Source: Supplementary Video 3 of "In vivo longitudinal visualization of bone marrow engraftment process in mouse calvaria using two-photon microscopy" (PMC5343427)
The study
The authors glue a small cover glass onto the exposed skull bone (calvaria) of mice, so that the same bone marrow cavities can be imaged repeatedly through the bone by two-photon microscopy, and use this to follow marrow after transplantation.

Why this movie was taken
It belongs to the baseline imaging of normal marrow, in an anaesthetised, non-transplanted DsRed-expressing mouse (CAG-DsRed*MST) imaged 1 week after the window was attached. Red is DsRed-expressing cells; green is FITC-dextran injected into a vein to label blood vessels; blue is second-harmonic signal from bone collagen. It is a single panel, a small field of view (about 258 µm across) in one marrow cavity, filmed at a single depth that is not stated. Scale bar 75 µm. No clock is printed. The methods give 0.2 frames per second (5 s per frame) and 70 frames for time-lapses, but this file has 100 frames, so its exact timing is unsure.

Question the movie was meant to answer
What movement, if any, do cells in a normal marrow cavity and its blood vessels show during an imaging session?

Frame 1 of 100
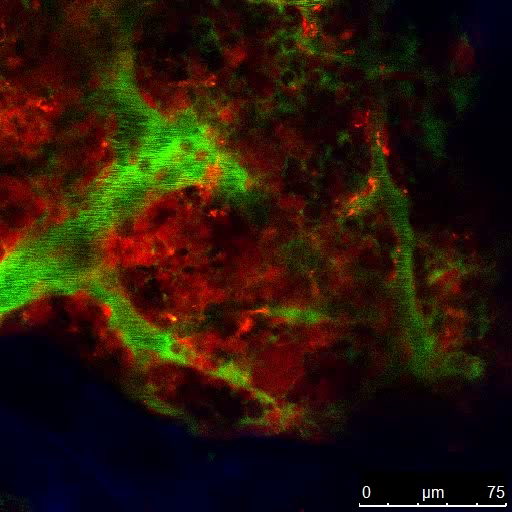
Blood is flowing through the sinusoids of a living marrow cavity, where blood-forming cells are packed between thin-walled vessels and enclosed by bone, whose collagen signal is faint here. Marrow sinusoids are known to be wide, slow-flowing and lined by leaky endothelium, which lets newly made cells enter the blood and circulating cells stop and home.

FITC-dextran fills the plasma of a branching sinusoid roughly 30 µm across and of a narrower vessel near 10 µm. Fine streaks along the scan lines in the large vessel fit blood cells that exclude dextran and pass faster than the scan can draw them. In its upper branch, several round profiles of about 5–7 µm, some with DsRed, are drawn whole, so these cells are probably slow or held near the wall; one frame cannot tell which.

Outside the vessels, DsRed varies among the crowded marrow cells, and bright elongated cells lie along the narrow vessel, possibly perivascular or endothelial. Dextran also outlines cells in the upper parenchyma, suggesting leakage or small sinusoids cut obliquely.

The marrow looks perfused and intact. The movie tests which cells move at rest: those in the blood, those at the wall, or those in the parenchyma.

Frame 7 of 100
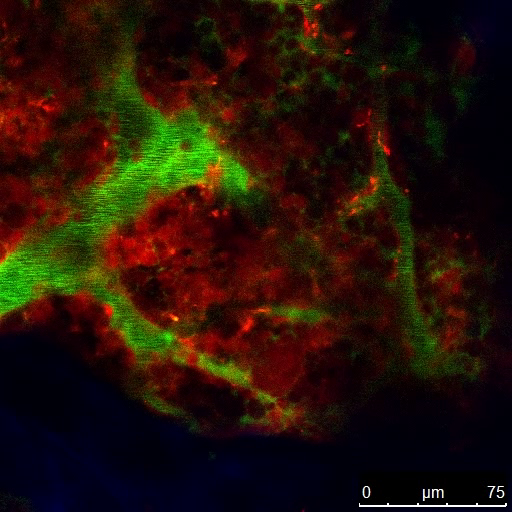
The blood cells in the large sinusoid now separate into different behaviours. In its upper branch, one round, dextran-excluding cell keeps its place within about 1 µm through the whole interval, about 30 s if the 5 s rate applies, while streaks of flow continue around it. It is probably adhering to the vessel wall above or below this plane. Beside the opposite wall, where the branches meet, a second dark round profile and a faint DsRed profile directly next to it also stay put. The round cells in mid-lumen have gone. Others appear beside the first held cell at frames 4 and 5, about 8 µm apart, so they are either one moving cell or two passing ones. An elongated DsRed profile lay along the opposite wall in a single frame.

In the narrow lower vessel, at least one DsRed-positive cell interrupts the dextran and creeps some 8 µm toward the wider branch by frame 7, so this vessel appears to drain into the larger sinusoid. A cell that nearly fills such a vessel would slow and fill the gap between its walls.

The parenchymal cells, the bright perivascular cells and the vessel outlines hold their positions, so movement so far is almost entirely inside vessels. The dextran outlining parenchymal cells shows no clear spread.

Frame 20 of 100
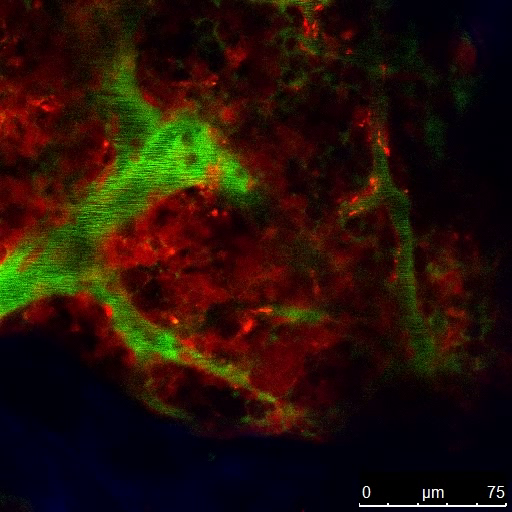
The cell held in the upper sinusoid branch has probably crept along the vessel wall. A round, dextran-excluding profile stays put until about frame 11, then lies roughly 3–4 µm further up the branch by frame 19. One cell could do this by crawling or by partial detachment and recapture, but replacement by a new arrival is possible, because the profile is indistinct around frames 15–17. The pair of profiles at the opposite wall has not left. Round cells lie near the held one at frames 17, 19 and 20, in different places and with none at frame 18, so they are probably successive passers-by; round cells at the branch's far end at frames 18–20 also change place by 6–7 µm each frame. Elongated DsRed streaks, in the upper branch at frame 12 and in the trunk at frame 20, are probably blood cells smeared by their passage.

In the narrow lower vessel, the first DsRed-positive cells reach the wider branch by about frame 12. Another follows from about frame 17 at roughly 4 µm per frame, far slower than the streaked flow, as expected where a cell nearly fills the lumen.

Dextran outlines in the upper parenchyma lose almost a third of their signal since frame 7 while trunk plasma barely dims, so they do not follow plasma exactly; a focal change could do this. The parenchymal and perivascular cells still hold position.

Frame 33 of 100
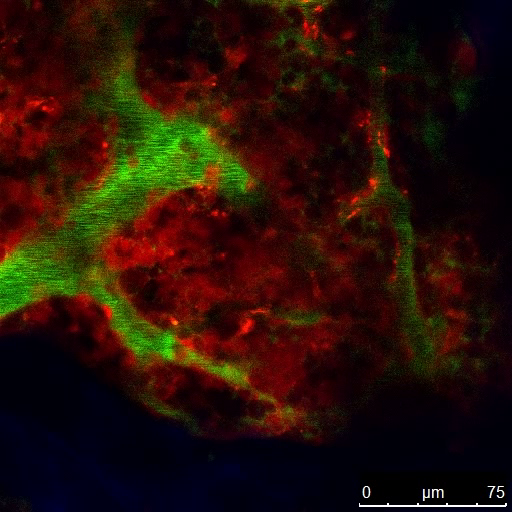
The sinusoid keeps blood cells at two sites while the first held cell goes on shifting slowly. The first round, dextran-excluding cell rests until about frame 23, then moves some 3–4 µm back toward the trunk by frame 33, roughly undoing its earlier advance. If it is one cell, this slow reversal fits crawling better than steady drag by the flow. At 5 s per frame its pace would be about 5 µm per minute, the order of the 9–10 µm per minute reported for patrolling monocytes, whose paths in small vessels do not depend on flow direction [PMC8485030], but nothing here identifies the cell type.

The dark profile at the opposite wall, where the branches meet, and the faint DsRed profile next to it, both present since frame 1, become clearer here. They move 2–3 µm along the wall toward the trunk, so they could be a tethered or crawling pair. On the facing wall, a brighter DsRed bulge has not moved since frame 1 and is more likely a resident structure.

In the narrow lower vessel a third DsRed-positive cell creeps toward the wider branch from about frame 27, then covers some 15 µm between frames 32 and 33, as if freed where the lumen widens. Streaks persist, and the parenchymal and perivascular cells still hold position.

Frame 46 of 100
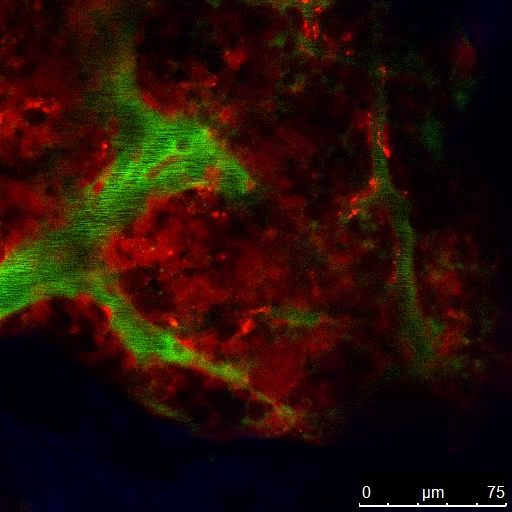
The sinusoid turns over one of its wall cells, while others stay and a brightly DsRed-positive cell begins to creep. The round, dextran-excluding cell in the upper branch stays within about 2 µm for the whole interval, so its earlier shifts look like short moves between rests. At the opposite junction wall, the dark member of the pair is lost by about frame 41, just after a burst of round cells crosses the branch at frames 38–40. Collision or flow may have dislodged it, but it could also have left the plane. Its faint DsRed companion becomes indistinct around frames 41–45 yet a similar profile lies at the same site at frame 46.

Further toward the trunk, a bright DsRed profile appears on that same wall by frame 41, moves some 6–8 µm along it by frame 44, then only about 2–3 µm by frame 46. Such slowing fits rolling or crawling toward firmer attachment, though the cell's identity is unknown. A similar bright profile at frame 40, already further down the wall, is probably a separate passing cell.

Elongated profiles some 15 µm long lie along the vessel axis at frames 42 and 46, in different places. They are probably free-moving blood cells stretched by motion during the scan, although deformed cells are possible. The parenchyma shows no clear migration.

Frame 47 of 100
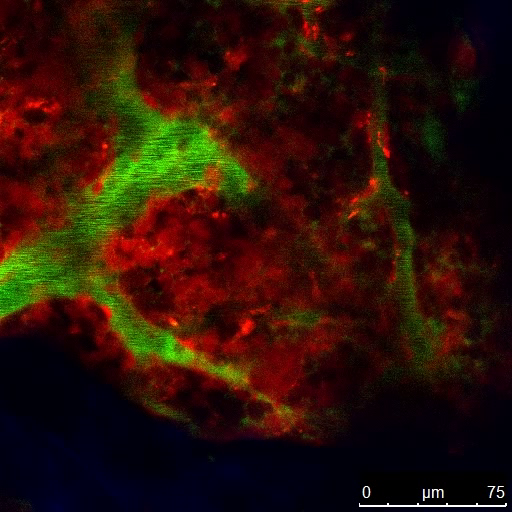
The sinusoid clears its fast-moving blood cells while keeping the slow ones at its wall. The elongated profile that lay along the upper branch is gone one frame later, probably about 5 s. This fits a free-moving cell stretched by the scan better than a deformed cell stuck to the wall, although a cell leaving the focal plane would also vanish.

Around that spot, the round dextran-excluding cell and the fainter cell at the junction wall stay within about 1 µm. The bright DsRed-positive cell toward the trunk also shifts by less than 1 µm, so the slowing noted earlier has become at least a brief rest. That suggests firmer attachment, probably through adhesion molecules on the sinusoidal endothelium, but one interval cannot separate arrest from a pause in crawling.

Plasma looks brighter in this frame, but DsRed and the bone collagen signal rise with it by a similar 15–20%, so the step comes from the recording and not from better perfusion. Flow streaks persist beside the held cells, so stalled flow across the vessel does not explain their rest. The parenchymal and perivascular cells hold position.

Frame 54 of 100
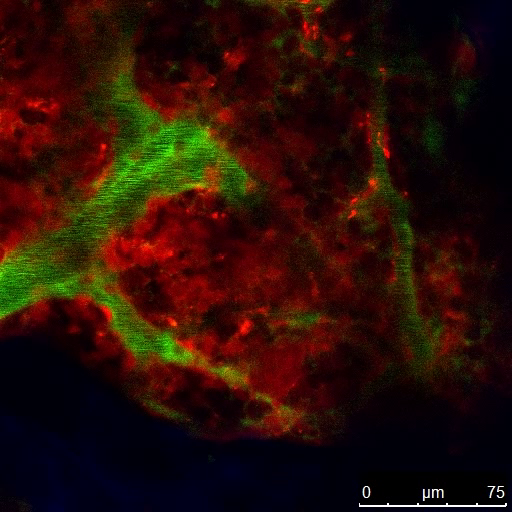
The sinusoid loses one of its slow cells while keeping others, so lodging at the wall is reversible or carries cells out of this plane. The bright DsRed-positive cell toward the trunk rests until about frame 51, fades at frame 52 and is gone from its site by frames 53–54. Its fading profile could mean that it crawled around the curved wall, flattened or detached; nothing here shows it crossing into the marrow. The firmer attachment suggested earlier was therefore probably a pause.

The faint cell at the junction wall stays within about 2 µm, and the dextran-excluding cell in the upper branch shifts only about 1.5 µm. A reddish profile at the wall of the lower branch's mouth also keeps its place, so a branch point may retain cells too. Faint round cells in the trunk nearby lie in a different place at each sampled frame, which fits passage and not retention.

Several elongated DsRed-positive cells cross the upper branch together at frame 50, and another streak follows at frame 51; neither group is there a frame later. Cells therefore arrive in bursts past the held ones, and flow continues. The parenchymal cells hold position.

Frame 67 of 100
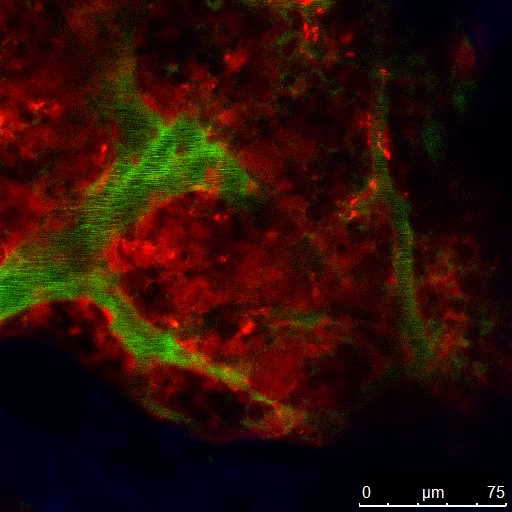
Blood cells drain from the narrow lower vessel while the sinusoid keeps its longest-held sites. A DsRed-positive cell breaks the plasma column of the narrow vessel at about frame 58, creeps toward the wider branch, quickens after frame 61 and reaches it at about frame 65. It covers some 25 µm, mostly at 4–7 µm per frame, and the column closes behind it. Like the cells before it, it moves outward, so this vessel feeds the larger sinusoid one cell at a time, probably because its lumen is little wider than a blood cell.

In the upper branch, the round dextran-excluding cell stays within about 2 µm, though it is indistinct in some frames, and the faint DsRed profile at the junction wall barely shifts. Other round profiles appear near the held cell at frames 60, 61, 65 and 66, in different places and absent between, so this region is visited often but mostly briefly. Elongated DsRed cells pass at frames 55, 57 and 62. The reddish profile at the lower branch's mouth is fainter but still there.

The tissue shifts by about half a micrometre near frame 56 and every channel brightens together at frame 60, so small changes in plasma signal do not establish altered perfusion. The parenchymal and perivascular cells show no clear migration.

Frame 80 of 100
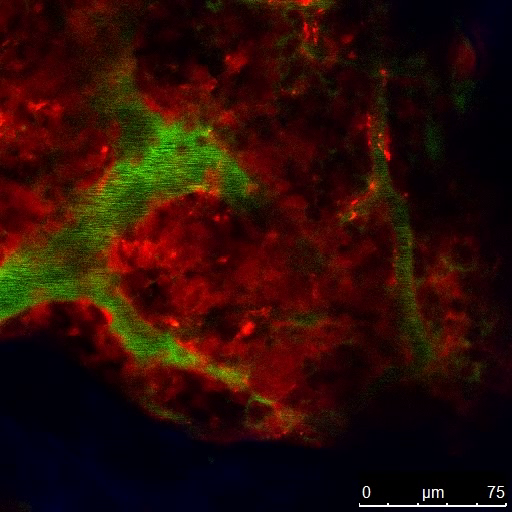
A second dark cell comes away from the sinusoid wall and joins the long-held one. At about frames 67–70 it is only a notch in the upper branch's marrow-side wall, close to the held cell. By frames 76–80 it is a round, dextran-excluding profile with little DsRed, and a thin rim of plasma has opened between it and the wall, whose DsRed ridge has not moved. From frame 72 to 80 it shifts about 3–4 µm, ending about 11 µm from the held cell. It could be a cell crawling along or around the wall, or one entering the vessel from the marrow. A slight focal drift that brings a wall-attached cell into view would look similar, so crossing is not shown.

The long-held cell remains within about 2 µm of its place, and the faint DsRed profile at the junction wall also stays. Two slow cells in the same few micrometres favour a locally adhesive wall or sheltered flow.

Flow streaks persist, although plasma signal in the trunk does not brighten overall. No travelling gap crosses the narrow lower vessel. The dark break at its narrow end is long-standing, and the dextran outlining a round cell there is clearer. The parenchymal and perivascular cells still show no clear migration.

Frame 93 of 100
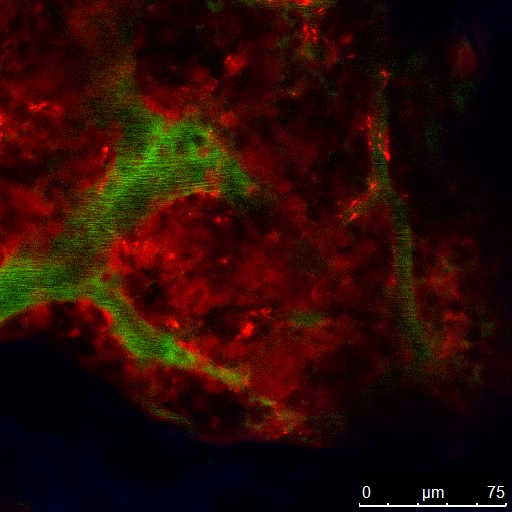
The sinusoid keeps two dark cells in its upper branch and receives repeated short visits beside them. The long-held dextran-excluding cell drifts about 2–3 µm by frame 88 and partly returns by frame 93. The newer dark cell goes on easing away from the wall, about 2 µm over the whole interval, so the gap between them narrows slightly, to about 9–10 µm. A DsRed-positive round cell appears just below them at frames 83–84, 91 and 93, but it is missing from that place at frames 85–89 and 92, so these are probably successive arrivals or one cell that comes and goes, not a lasting member of the group. By frame 93 another round profile lies on the trunk side. Repeated stops at this place fit local adhesion, sheltered flow or crowding.

At the mouth of the lower branch, a distinct reddish round cell settles from about frame 88, some 8 µm from the earlier profile, which has faded, and then stays within about 1 µm. Elongated DsRed profiles at the trunk wall at frame 84 and in the upper branch at frame 88 are soon gone, so passage continues beside retention.

Dextran outlines around cells fade together with the plasma while DsRed nearly holds, which fits tracer loss or slight focal change better than local blood-cell movement. The parenchyma shows no clear migration.

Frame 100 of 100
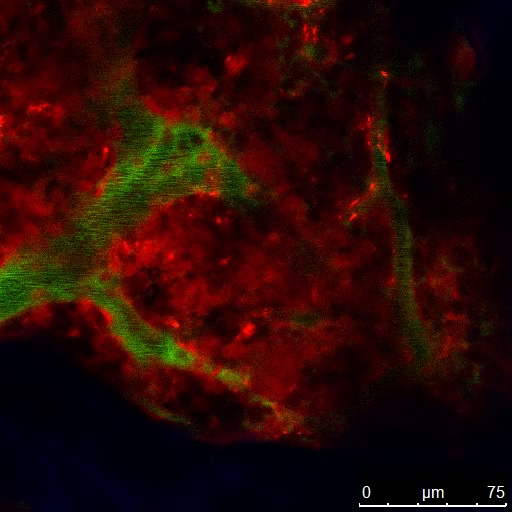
The sinusoid ends the movie holding two dark cells side by side in its upper branch, and they close up instead of washing away. The long-held dextran-excluding cell moves about 2 µm toward the newer one, which advances about 1 µm, so their spacing falls from roughly 9–10 to 7 µm by frame 100. DsRed-positive round cells lie close by at frames 97 and 100 but on different sides, so they are probably passing.

The reddish cell at the lower branch's mouth stays. On the wall facing the junction, the DsRed bulge that has been there since frame 1 also stays. From frame 95 a point-like signal bright in both channels lies inside it and holds its place while fading, possibly an autofluorescent granule or ingested dextran; a bright DsRed cell sits beside it at frame 96 only.

In the narrow lower vessel, a DsRed-positive profile breaks the plasma column again from about frame 96 and stays within 1 µm to the end, so a cell may be lodged there before moving on.

In this single plane, resting marrow therefore shows motion mainly inside vessels: rapid flow, single-file creep out of a narrow vessel, brief stops and prolonged retention. No parenchymal migration is evident and no crossing of the vessel wall is established, but slower movement or movement at other depths would be missed.

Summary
Marrow sinusoids, as known from other work, are wide, thin-walled vessels with slow flow, about 0.2 mm/s in mouse calvaria [PMC7156750], through which blood-forming tissue exchanges cells with the circulation. Here blood keeps flowing through all 100 frames, about 8 min if the uncertain 5 s rate applies, while cells at certain sites resist it.

A round, dextran-excluding cell (or successive cells) occupies the upper branch. It shifts 3–4 µm between frames 11 and 19, moves back by frame 33, then mostly rests. A brighter DsRed-positive cell slows near the trunk wall at frames 41–46, rests until about frame 51 and is gone by frame 54. A second dark cell comes away from the upper branch's wall at about frames 67–80, and the two end about 7 µm apart at frame 100.

In the narrow lower vessel, DsRed-positive cells break the plasma column and creep out into the wider branch, at frames 1–12, 17–24, 27–33 and 58–65, often at about 4 µm per frame. Retention elsewhere probably reflects adhesion, sheltered flow or both. Packed parenchymal and perivascular cells hold position. Plasma dextran looks dimmer by the end, but persistent streaks argue against stopped flow.

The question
Movement is almost entirely inside the vessels: fast passage, single-file creep through a narrow vessel, brief stops, prolonged retention and slow shifts of a few micrometres. The profile lying along the vessel axis at frame 46 and gone at frame 47 shows rapid passage. Frames 58–65 show creep out of the narrow vessel, frames 11–33 slow shifting, frames 41–54 slowing, rest and loss, and frames 67–100 a second cell joining the first. Parenchymal cells show no clear migration between frames 1 and 100, and no cell is proved to cross the wall.

The movie answers the question partly. It has one plane, a short and uncertain duration, some 2 µm of sideways drift, probable focal drift, steps in brightness shared by all channels, and sampling too slow to follow fast cells, so it cannot exclude slow or out-of-plane migration.

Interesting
1. The upper branch holds round cells. One apparently reverses direction, and another leaves the wall at frames 67–80. They could be leukocytes patrolling a locally adhesive wall, and the second could instead be a cell entering the blood from the marrow, or a wall cell brought into view by focal drift. I am fairly confident of retention, but not of crawling, crossing or identity. Faster volumetric imaging with leukocyte labels, flow mapping and blockade of VCAM-1/VLA-4 or selectins would test it.

2. Two DsRed profiles near the junction may be residents. A faint one at the opposite wall is there from frame 1, shifts only about 3 µm and is indistinct at times, so it could be a tethered cell or a bulging endothelial cell. A brighter bulge on the facing wall stays within about 2 µm for all 100 frames and gains a point-like signal at frame 95. It could be a macrophage, an endothelial cell or a megakaryocyte protrusion, which reach into sinusoids as processes 4–10 µm thick [PMC6211653]. My confidence is moderate that the bulge is resident and low on identity. Endothelial, macrophage and CD41 labels in three dimensions would distinguish these.

3. Dextran outlining cells in the upper parenchyma falls to about a fifth by frame 100, while trunk plasma falls to about half, bone collagen signal to about 60%, and DsRed around those cells hardly changes. Leaked tracer may be washing out or being taken up, but focal drift is a strong alternative, because in the paper's depth stack of normal marrow such outlines are strong at some depths and absent at others. My confidence in a biological cause is low. Drift-corrected stacks with dextrans of different sizes and unilluminated control regions would test it.

